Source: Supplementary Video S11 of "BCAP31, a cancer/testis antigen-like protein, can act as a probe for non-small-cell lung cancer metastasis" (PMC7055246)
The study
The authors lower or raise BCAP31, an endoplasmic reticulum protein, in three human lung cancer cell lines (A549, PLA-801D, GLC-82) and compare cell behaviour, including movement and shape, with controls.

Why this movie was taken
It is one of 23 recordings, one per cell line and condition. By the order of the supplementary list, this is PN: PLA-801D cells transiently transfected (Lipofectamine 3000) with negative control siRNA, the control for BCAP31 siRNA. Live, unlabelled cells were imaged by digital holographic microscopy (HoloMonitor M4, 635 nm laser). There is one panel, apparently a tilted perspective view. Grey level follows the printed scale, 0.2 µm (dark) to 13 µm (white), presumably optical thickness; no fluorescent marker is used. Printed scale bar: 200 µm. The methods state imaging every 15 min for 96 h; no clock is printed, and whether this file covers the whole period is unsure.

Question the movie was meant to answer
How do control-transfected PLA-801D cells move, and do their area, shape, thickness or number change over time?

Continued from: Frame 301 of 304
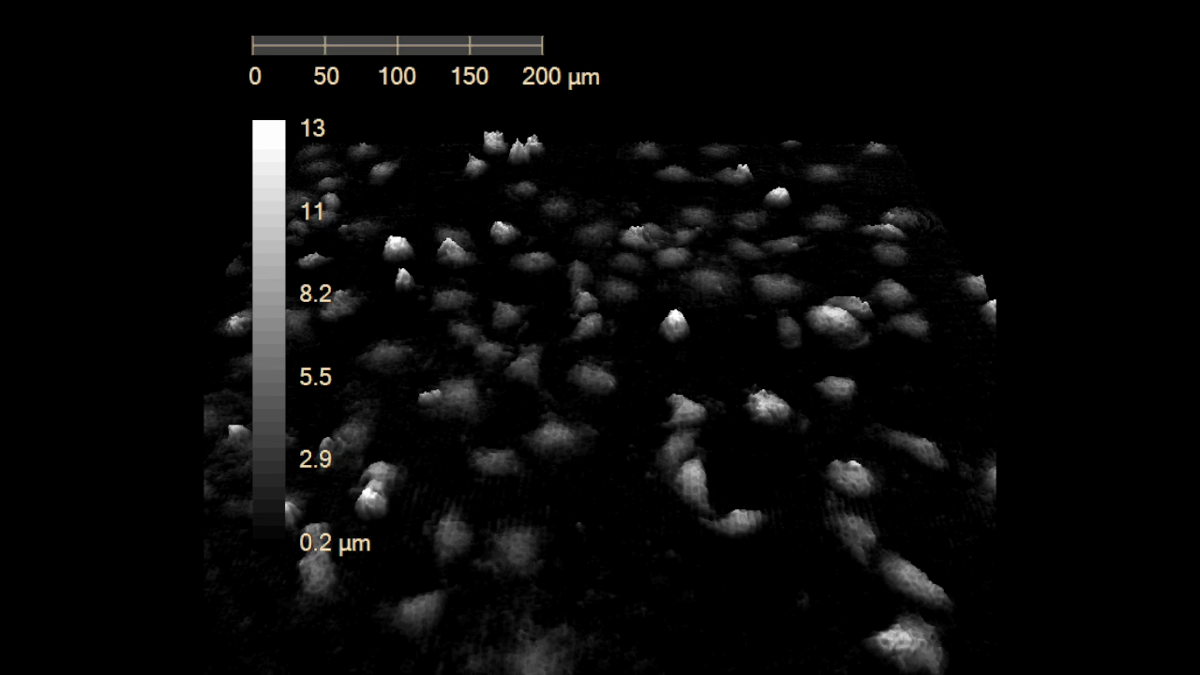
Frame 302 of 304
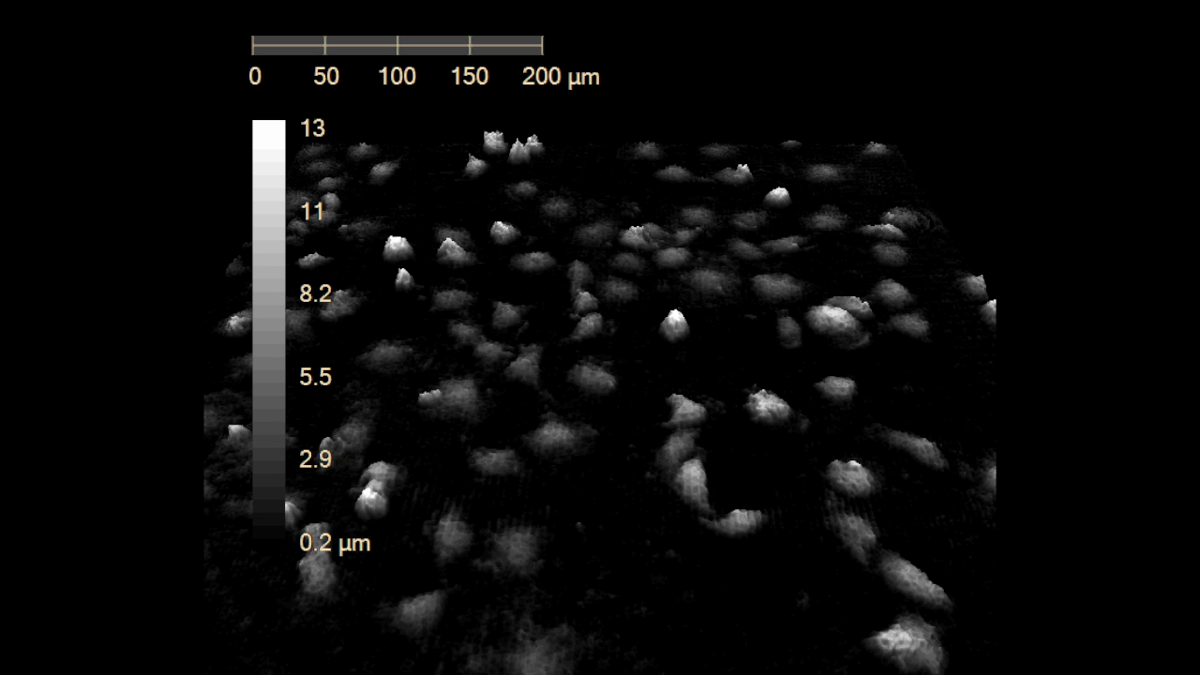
The PLA-801D cells show no change over this single-frame step. The tall ball behind the central group remains smooth and undivided, the bright left-hand pair keeps its two stacked lobes, and the central chain of touching cells holds its contacts. Each recorded image is held for six frames, and this is the same recorded time point shown again, so the stillness is not evidence of stable adhesion, paused migration or mitotic arrest.

The open questions therefore stay open: whether the ball is in mitosis or only under high cortical tension, and whether the stacked lobes are daughters or overlapping partners. The control population still combines thin, spread cells with compact, thick ones and a few elongated cells, consistent with individual cells differing in their balance of adhesion and contraction.

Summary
PLA-801D cells appear to switch between adhesion with spreading, which flattens them, and actomyosin contraction with loosened adhesion, which makes them tall and round. Mitosis uses the second state, and daughters then respread. No clock is printed. The file holds 51 recorded images, each shown for six frames; if they are 15 min apart, as the methods state, they cover about 12.5 h rather than 96 h. That would fit the mitotic balls, which are mostly seen in only one or two images before they split.

A tailed cell rounded by frame 13 and divided by frame 31; two more divided by frame 67, and a burst of three followed between frames 121 and 151. Later clear divisions came by frames 169, 205 and 277. Daughters flattened, often stayed linked, then parted; one pair let go between frames 121 and 151. Between divisions, cells crawled in short steps and often reversed, as the foreground cell did by frame 85. One crawler stopped, rounded and divided by frame 151. From frame 217 on, cells mostly traded brief contacts and partners and rounded or relaxed without dividing. The molecular causes are inferred from shape, since nothing was labelled.

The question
The movie answers this partly. Control cells move individually, with short, reversible crawling, tail retraction and transient contacts (frames 67–121, 187–229, 301), and I saw no shared direction beyond field drift, most of it before frame 13. Area, shape and thickness change repeatedly in single cells, most strongly around mitosis (frames 49–85, 151–205). The population also shows a slow trend: the surface it covers rises by about 30% from the first to the last recorded images, after approximate perspective correction, while the brightness of covered areas changes little overall and falls by about a tenth in the nearer half. Automated counts rise by roughly a tenth. About nine clear divisions contribute, but cells also enter and leave and perspective hides some, so growth and spreading cannot be separated. Covered area also rises in the movies listed as BCAP31 siRNA (S12) and untransfected PLA-801D cells (S10), so this trend is not special to the control. One field each, at different densities, cannot show an effect of BCAP31 on movement; speed and mean area per cell need tracking.

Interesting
Some cells round up fully yet flatten undivided: the central ball, which appears to do so twice (frames 115–151 and 241–301), and the bright cell far back on the left, which rounds by frame 187, relaxes and tapers by frame 265, and rounds again by frame 289. Interphase HeLa cells can round through actomyosin contraction after partial loss of adhesion, a path resembling mitotic rounding [PMC10165398]. Weak adhesion, transfection stress or failed mitosis could therefore all produce this. I am confident of the shape changes, not the cause. A histone reporter with a myosin or membrane marker, in transfected and untransfected cells, would separate these.

Daughters stay joined after cleavage; the pair formed by frame 67 kept a neck until between frames 121 and 151, about eleven recorded images. At 15 min each that is under 3 h, close to the 2–3 h given for normal adherent fibroblasts [PMC5823655], so it need not be slow abscission. Persistent cell contact could look the same. Confidence is moderate. Labelled tubulin and CHMP4B, or a dye-exchange test for open bridges, would decide.

Two neighbours divided two recorded images apart (frames 139 and 151). They started several cell lengths apart and came into contact by about frame 97, so newly born sisters are unlikely; a local cue or coincidence remains. Confidence is low from one case. Lineage tracking with FUCCI reporters, compared against randomised division times, would test it.

